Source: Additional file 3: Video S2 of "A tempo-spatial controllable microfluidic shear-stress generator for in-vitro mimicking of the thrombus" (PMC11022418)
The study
The authors build a microfluidic chip that produces a wide range of shear stresses and use it to examine how flow affects the shape and attachment of human umbilical vein endothelial cells (HUVECs).

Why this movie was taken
It belongs to the long-exposure tests. HUVECs were loaded into a fibrin-primed channel (200 µm wide, 50 µm high), grown towards confluence under slow medium perfusion, then exposed to a set flow at 37 °C and 5% CO2. The images are greyscale transmitted light, apparently phase contrast, with no fluorescent marker. According to the caption, the file covers "static" culture (actually slow perfusion, 0.17 dyn/cm2) for 48 h, then 3.9, 8.3 and 16.7 dyn/cm2 for 24 h each. The first frame is a text card for the 0.17 dyn/cm2 culture, which it says includes attachment; the last frame carries a shear label and a clock (23:48:00). Images were taken every 2 min in the 24 h experiments; the interval between movie frames is not stated. No scale bar is visible in the frames supplied; flow direction is not stated.

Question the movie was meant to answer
Does the level of shear stress affect the number, attachment and growth of the cells over time, and if so how?

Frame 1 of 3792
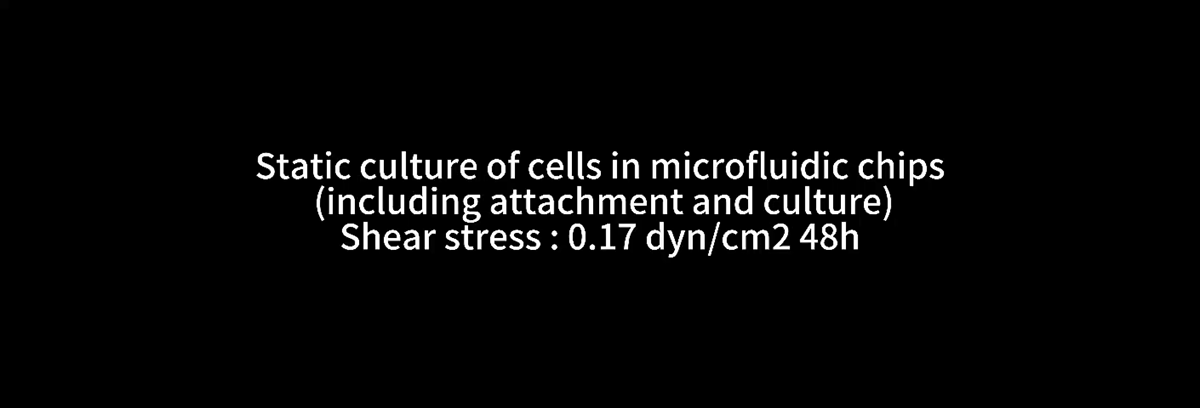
Human umbilical vein endothelial cells, which line a vessel in the body, are here asked to line a fibrin-primed channel 200 µm wide, only several spread cells across. In other work, endothelial cells grip fibrin largely through integrins such as αvβ3, which link the matrix to actin at focal adhesions, while VE-cadherin joins neighbours into a sheet. Flow drags on their upper surface, and the force is sensed by the glycocalyx, channels such as Piezo1 and the PECAM-1/VE-cadherin/VEGFR2 junctional complex. Sustained laminar shear typically strengthens adhesions, realigns actin and slows the cell cycle, but cells with immature adhesions can be peeled away.

The experiment sets that adaptation against detachment: the cells first settle and grow under slow perfusion for 48 h, then separate 24 h tests apply 3.9, 8.3 and 16.7 dyn/cm2, from roughly venous to arterial levels. At 0.17 dyn/cm2, named on this card, medium still brings nutrients but drag is far below typical venous shear, so this stage should mainly reveal attachment, spreading and division.

No cells are visible yet, so their starting density and shape are unknown. Since the card includes attachment, the first images will probably show rounded, newly loaded cells.

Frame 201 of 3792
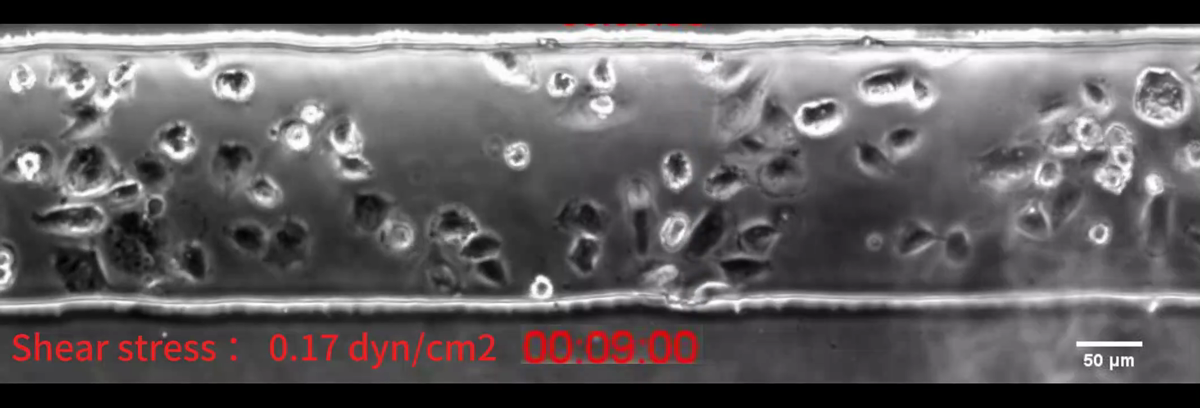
The HUVECs are in the middle of attaching. Some are still rounded and phase-bright, about 20 µm across by the scale bar, meaning they stand tall with little contact with the fibrin. Others have flattened into darker, angular or spindle-shaped cells, as expected once integrins engage and actin-driven protrusions widen the footprint. My forecast of rounded cells was only partly right.

The clock reads 9 min, yet spreading this far usually takes tens of minutes on matrix, so timing probably began after an initial settling period. The mixture could reflect uneven settling or adhesion; some bright cells may instead be dividing or dying, which one image cannot settle.

The cells sit singly or in loose clusters with bare fibrin between them, so no continuous VE-cadherin-joined sheet has formed. Their long axes point in varied directions, consistent with drag too weak to align them. Closing the gaps will require further spreading, migration and division.

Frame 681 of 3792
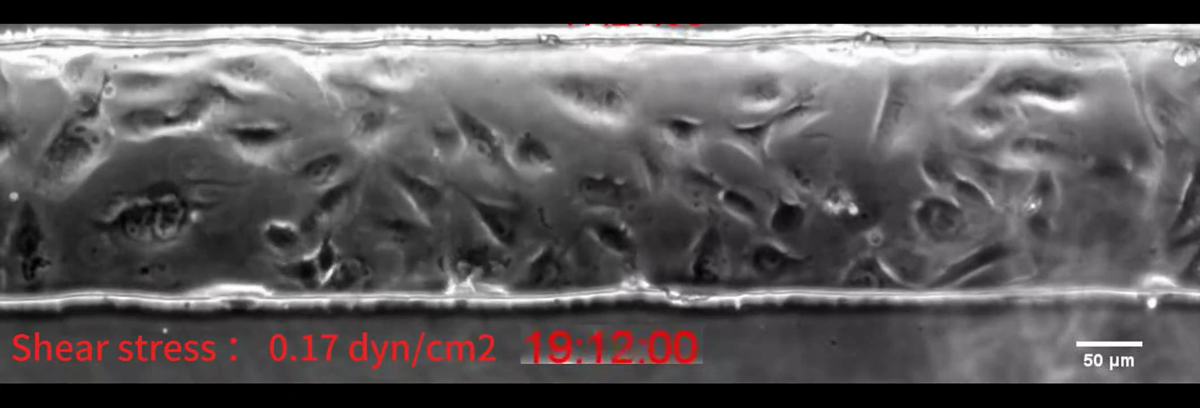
The HUVECs have moved from attachment to spreading and migration, and a few have already divided. Most of the rounded, phase-bright cells were gone by about 3 h, and flattened cells dominated by 6 h. This favours slow settling or adhesion as the main reason for the earlier mixture, although some rounded cells may have washed away. Integrin adhesions probably matured while Arp2/3-driven lamellipodia widened each footprint on the fibrin.

Two mid-channel cells divide near 4 h: one spread cell becomes a bright oval, is a touching pair at 4:03 and has re-spread as two separating spindles by about 5 h. Further pairs form near 17:48 and 18:20. Such early mitoses suggest that some cells were already in cycle when seeded.

From 6 to 19 h the cells kept changing shape, direction and neighbours, but the number of cell bodies rose little. Smooth areas remain and long axes still vary, so contacts look transient rather than locked into a VE-cadherin-joined sheet, and 0.17 dyn/cm2 has imposed no obvious alignment.

One very large cell near the lower wall carries a tall domed body at 5–7 h, which flattens and lengthens, then shows several rounded compartments by about 12 h, perhaps vacuoles or multiple nuclei. The smooth territory around it is probably its own thin lamella. A bright clump that shrank in mid-channel is probably dying cells or their remains.

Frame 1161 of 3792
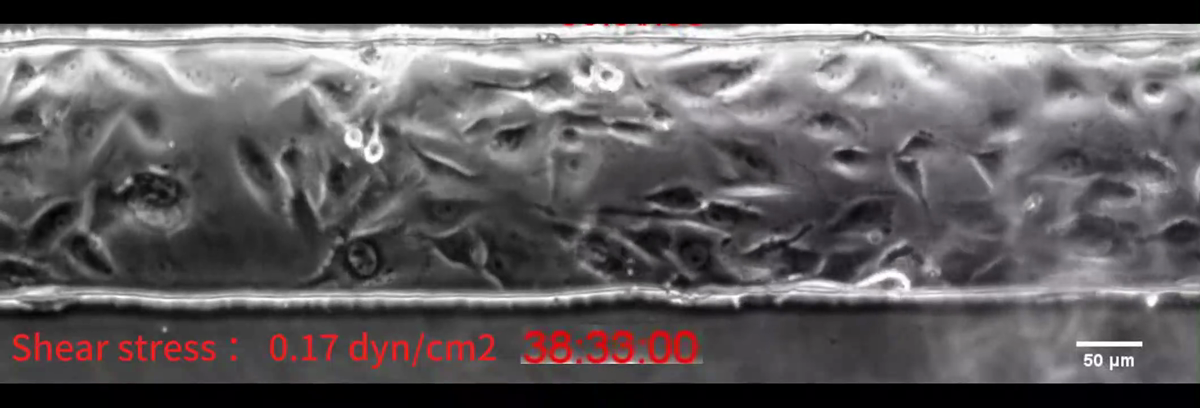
The HUVECs divide more often than before while continuing to migrate. Phase-bright round cells recur from about 22 h, and the clearest burst comes at about 35 h. Between roughly 34.5 and 36.5 h, at least five round cells in the middle of the field each split into a touching, similar-sized pair, and most have flattened again by about 37.5 h. This is mitotic rounding and cytokinesis: the cell loosens its adhesions, stiffens its cortex and splits before the daughters re-spread. Other pairs appear near 32 and 38 h.

Not every round cell is dividing. One small bright cell holds nearly the same place from about 23 to 27.5 h, too long for ordinary mitosis and more likely dying.

The rise after a first day with few divisions probably reflects recovery from seeding, with integrin and growth-factor signals driving more cells into S phase and little contact inhibition. Cells look somewhat more crowded through the centre, with a few neighbours lying along the channel, but axes elsewhere vary and no closed sheet is evident.

The large, compartmented cell stays put without visible division, and its body becomes more compact. The smooth ground around it looks like sparse cover but may be its own very thin lamella; the cell may be senescent or multinucleate.

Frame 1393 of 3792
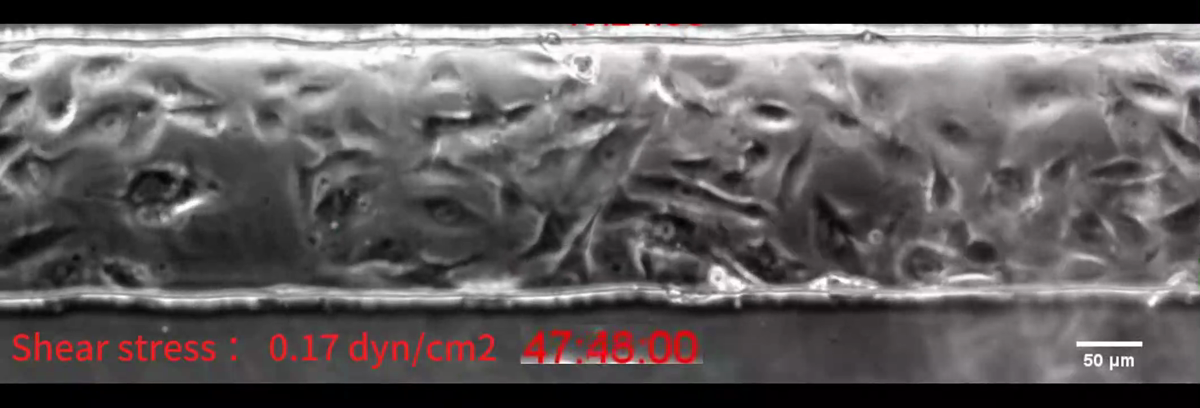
The HUVECs keep dividing while the layer grows slightly more crowded, bringing the slow-perfusion stage almost to its 48 h end. Two large single rounded cells at 40 h, then touching pairs at about 41.5–42.5 h, fit successive mitoses. Round cells are still numerous near 45 h, so my "burst" at 35 h was not the end of division. Few remain at 47:48, perhaps by chance. Not all are dividing: a small bright round cell stays in nearly the same spot from about 42.5 to over 46 h and shrinks a little, too long for a typical mitosis and more likely death.

By 45 h, mid-channel cells pack into a parallel, oblique bundle that persists, while neighbours point elsewhere. Crowding and contact guidance probably align them, rather than 0.17 dyn/cm2 of drag.

The compartmented cell's body stays compact and undivided. Fine striations fan out from it across the smooth ground to a curved edge against its neighbours, so this area, nearly 200 µm long, is probably its own thin lamella crossed by actin bundles rather than bare fibrin. The layer may therefore be closer to confluence than the smooth areas suggest, though smaller gaps remain and junctions are probably immature. Drag alone has neither stripped nor ordered it.

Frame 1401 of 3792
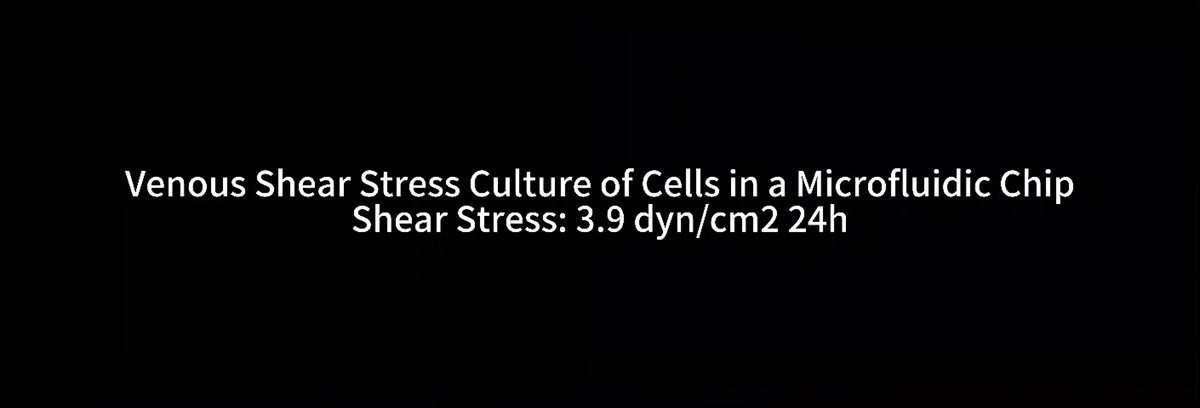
The HUVECs are out of view while the movie turns to the 24 h venous-level test, so no response to flow can be read yet. At 3.9 dyn/cm2, drag is about 23 times that of slow perfusion, yet a cell covering about 1,000 µm² would feel only roughly 0.4 nN. Spread endothelial cells typically pull on their matrix with tens of nanonewtons or more, so drag alone is unlikely to tear off well-anchored cells. Rounded mitotic or dying cells, standing taller on fewer adhesions, should be more vulnerable.

In other work, HUVECs align most strongly near 10–20 dyn/cm2, a range tuned partly by VEGFR3, so I expect partial alignment at most here, with migration and some division continuing. Whether this test follows the same cells is not stated. Its first images must therefore serve as its own baseline, because density or position may differ from the subconfluent layer seen at 47:48.

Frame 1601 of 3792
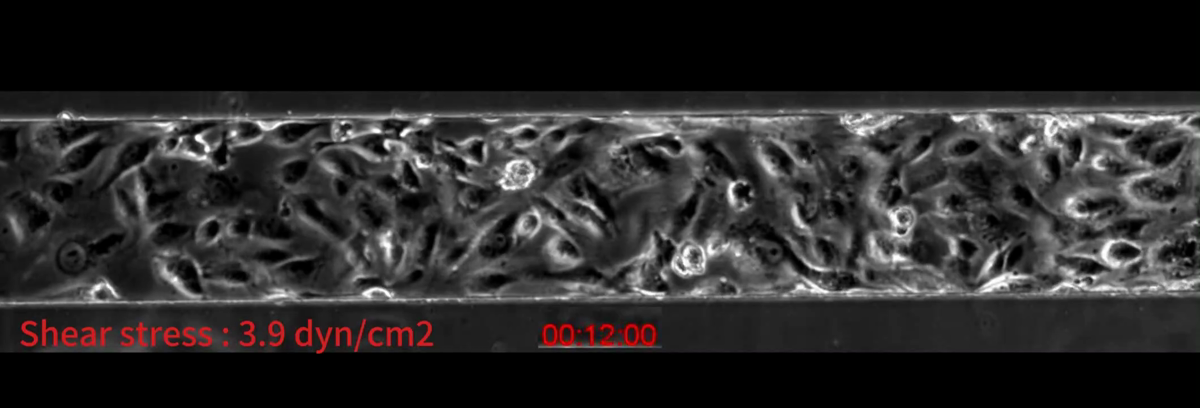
The HUVECs meet 3.9 dyn/cm² as a crowded, nearly confluent layer, and at 12 min they remain attached without common alignment. Dark, thick cell bodies with thin margins nearly fill the channel, their axes varied, though several toward one end lie roughly along it. This stage is shown at lower magnification, which exaggerates crowding, but at matched scale the cells are still somewhat denser than at 47:48. This is probably another culture or a later stage, and density cannot be credited to flow.

In other work, Piezo1-linked calcium entry and PECAM-1-complex signalling begin within seconds to minutes, while actin realignment takes hours. The existing shapes are therefore mostly baseline, including the few lengthwise cells.

Several bright, raised cells still cling on, showing that this drag has not cleared even some weakly spread ones. The two largest look lumpy, which favours blebbing, dying cells or clumps over smooth mitotic rounding. Bright cells also crowd the side walls, where shear in a rectangular channel is lower. Any earlier losses cannot be judged.

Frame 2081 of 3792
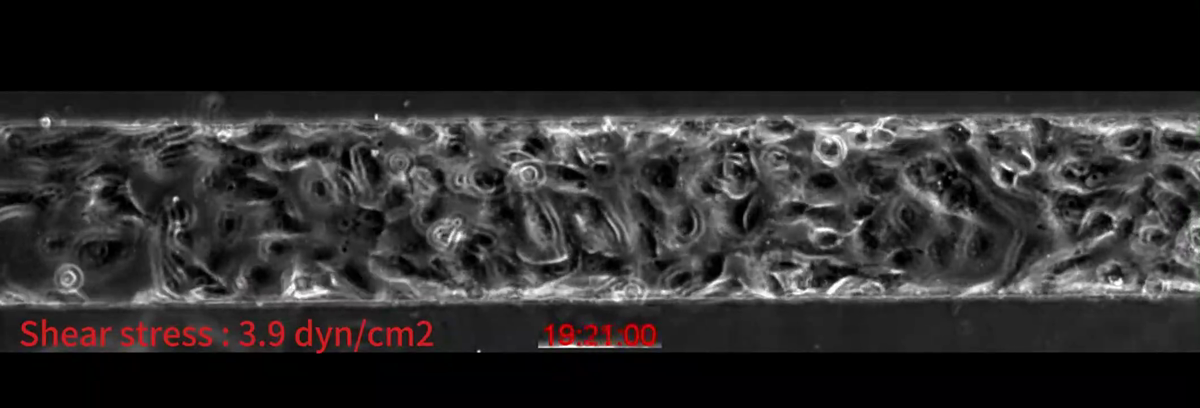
The HUVECs hold on through 19 h at 3.9 dyn/cm² and keep remodelling their crowded layer without lining up along the channel. Cells change shape and neighbours throughout, an orientation score in which 0 means no lengthwise bias and 1 means all lengthwise stays near 0, and by about 13 h a mid-channel group lies almost across the channel. In other work, HUVECs below about 10 dyn/cm² were misaligned or even perpendicular to flow (PMC4337723), so the lack of order fits a force under their set point. Crowding and cell-generated traction probably dominate orientation here.

The main local event is near one end, where round cells at about 7.5 h become touching pairs by about 8 h, as in division. Yet a group of bright pairs there stays raised until about 17 h, gathers into a lumpy clump by 14 h and only slowly disperses. Some cells probably divided, but so long a rounded state suggests that others failed to re-spread or were dying. None is evidently swept away in a burst.

Fewer raised cells are obvious by 19 h, although focus-dependent halos make late height and number hard to judge.

A broad, granular cell at 3 h draws into an oblique spindle by 10–13 h, then shortens but stays attached. Actomyosin contraction or crowding could explain this; its granules suggest vesicles or stress.

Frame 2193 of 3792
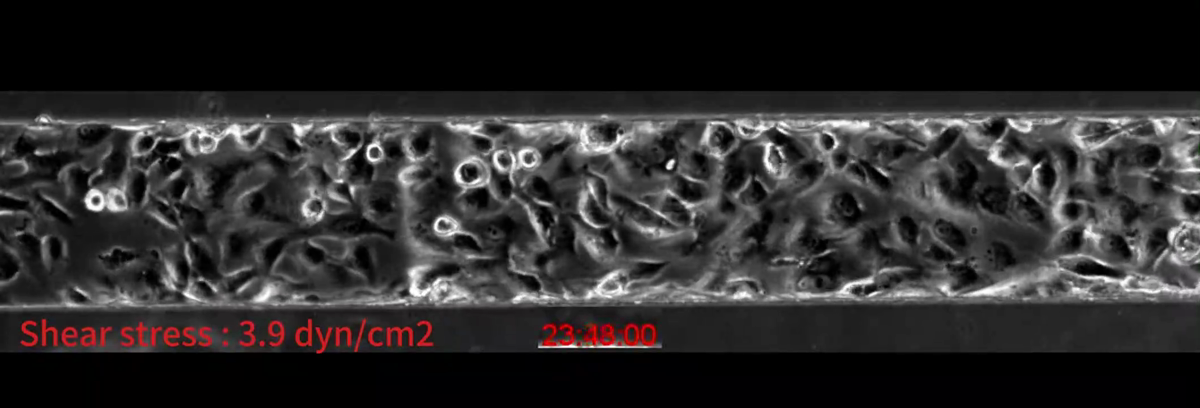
The HUVECs end the 24 h at 3.9 dyn/cm² still attached, crowded and dividing, with no common alignment. The clearest division here is near one end of the channel: a spread, star-shaped cell retracts at about 21:33, is rounded with a trailing strand by about 21:55, becomes lobed by 22:57 and is a touching, similar-sized pair from about 23:15 to 23:48. That order fits cortical stiffening and then actomyosin-ring cleavage. The cell keeps its place throughout, so venous-level drag did not dislodge it even with its adhesions reduced. A second small pair near a side wall may also be daughters.

A lumpy raised cell mid-channel persists for over 4 h and becomes more compact, too long for ordinary mitosis and probably dying. Nearby, an apparent fan-shaped margin resolves into narrow spindles just as focus sharpens at about 22:42, so it gives no evidence that a lamella retracted.

The same sharpening reveals more bright cells, so the fall in raised cells I reported by 19 h may have been partly optical. Apparent thinning is equally uncertain, and net growth remains unproven.

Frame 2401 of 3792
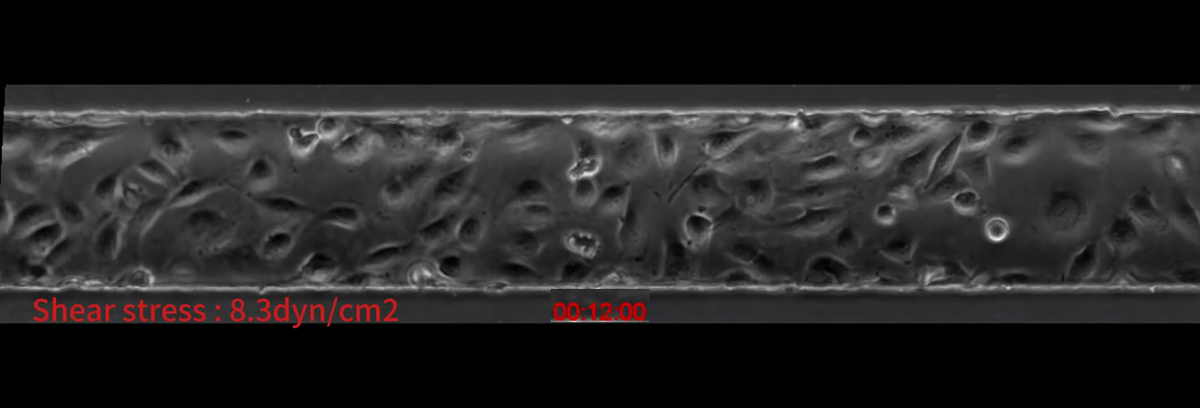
The HUVECs enter the 8.3 dyn/cm² test flatter and less crowded than those that ended at 3.9 dyn/cm². At 12 min this is most likely a separate culture's starting state: flow should already have triggered calcium and junctional signalling, but reshaping a whole layer takes hours. Softer contrast may exaggerate the flatness.

Many cells have a domed nuclear region and a thin, wide margin, implying broad adhesion to fibrin. Smooth areas between them could be very thin lamellae or bare matrix, so confluence is uncertain. Axes are mixed with a modest lengthwise bias already present, and a few oblique spindles probably predate the flow.

Drag has doubled to about 0.8 nN per 1,000 µm² of cell, still small beside typical traction forces. Raised cells remain, and mitosis is the likeliest reason. Mid-channel, a smooth touching pair at the start turns lumpy by 12 min, and a smooth round cell nearby also becomes lumpy: cortical blebbing is common during cytokinesis and daughter re-spreading. Another smooth, bright sphere could be an earlier mitotic cell. Whether these reduced footprints hold will test adhesion, and the extra room may let alignment emerge more readily.

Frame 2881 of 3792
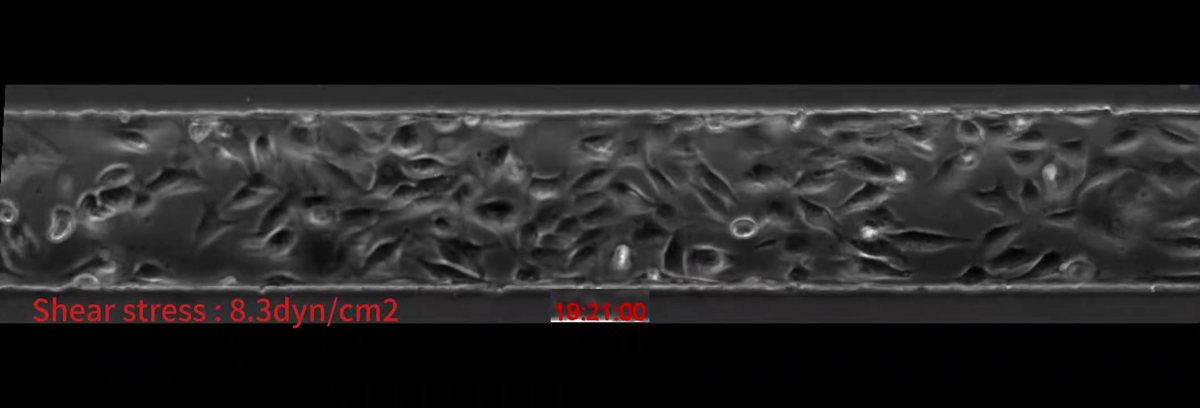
The HUVECs stay attached through 19 h at 8.3 dyn/cm² and many reshape from broad, domed cells into narrow spindles, giving the partial alignment that 3.9 dyn/cm² did not. The orientation score climbs from about 0.3 to 0.6 by 12–13 h, holds until about 17 h, then slips to about 0.5 by 19 h. This slow onset suits junctional sensing followed by Rho-GTPase-driven actin remodelling. Crowding and migration probably disturb the order, and without a matched static culture its cause is not proven.

The layer also creeps along the channel at roughly 3 µm/h on average, relative to the walls, always with more cells moving toward one end. Net movement was near zero at 0.17 and not evident at 3.9 dyn/cm², so flow probably polarises migration, most likely downstream, though flow direction is not stated.

Division continues under load. The round and lumpy cells seen at the start split into pairs within about an hour and re-spread, so they were mitotic rather than dying. Near one end, an unusually large, flat cell holds its place for 10 h, rounds by about 11 h, is bilobed and about 50 µm long at 12–13 h, and by 13:40–14:15 has pulled apart into two bodies. Cytokinesis therefore succeeded, although slowly.

Cell bodies become denser, by roughly a fifth in a crude count, suggesting net growth, but smooth regions persist and some loss remains possible.

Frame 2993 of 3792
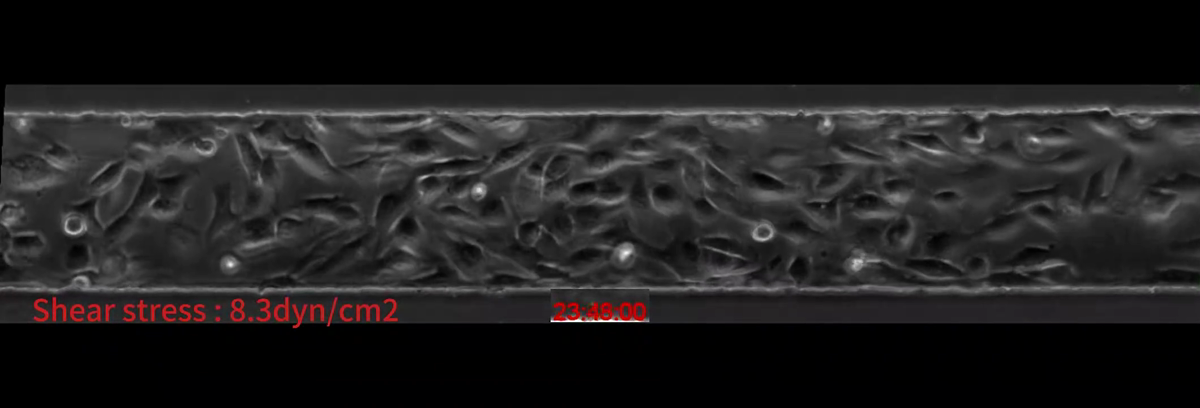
The HUVECs finish 24 h at 8.3 dyn/cm² still largely attached, but one broad cell near an end of the channel appears to be lost. It is flat at 19:21, coarsens and draws in by 20:09, is a rough, bright body by about 20:45 and a compact lump at 21:33, then is gone by about 22:00, leaving a smooth, probably bare patch. Ragged retraction without daughters suggests death and actomyosin contraction, with drag then removing a cell whose adhesions had already failed. It could be a descendant of the large cell that divided there at 13–14 h, but the link cannot be traced.

Flow alone does not clear poorly spread cells: a ring-like round cell and a bright oval one persist mid-channel for over 4 h, too long for ordinary mitosis. Another rounds briefly near 21:00, possibly dividing, though no daughters are clear.

Spindles remain common, some lengthwise and others oblique or steep. The orientation score, about 0.6 at its 12–17 h peak, falls to about 0.45 near 21 h and recovers only partly by the end, so alignment has not consolidated. The layer continues its slow creep toward the same end, yet neighbours have not visibly sealed the bare patch by 23:48.

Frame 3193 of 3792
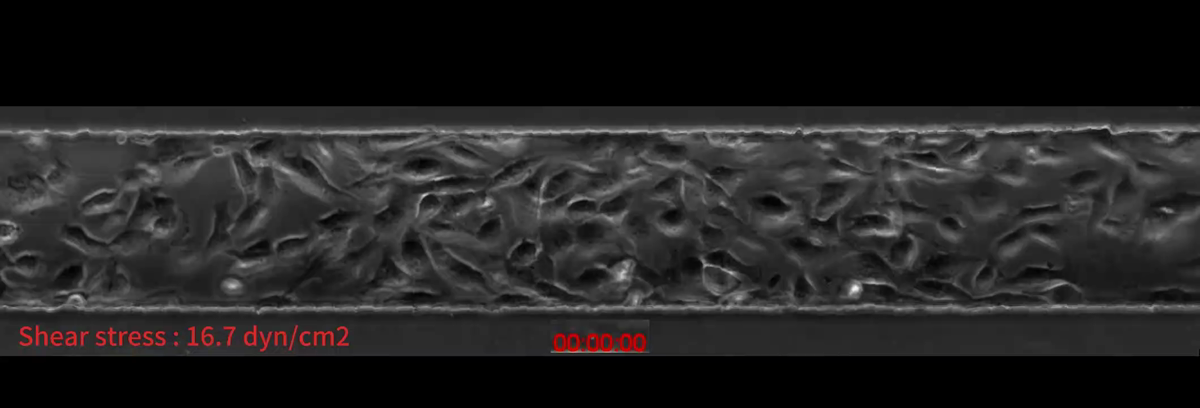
The HUVECs begin the 16.7 dyn/cm² test as the same layer that ended at 8.3: many spindles and the smooth, probably bare patch near one end keep their places. At least these two stages are therefore sequential, correcting my assumption of separate tests, and any response now builds on 24 h of flow conditioning. The close match suggests little elapsed time, though the clock resets.

Two ring-like round cells, one mid-channel and one near an end, are no longer at their sites, while the bright oval cell has become ragged. Raised, weakly attached cells may have been stripped as flow rose; death or re-spreading could also explain individual changes. Two other bright bodies remain, so clearance is selective. A nearby spindle looks broader, but focus has changed too.

Spread cells hold on, with drag now about 1.7 nN per 1,000 µm². Their axes remain mixed, giving a baseline for this shear level, which aligns HUVECs strongly in other work.

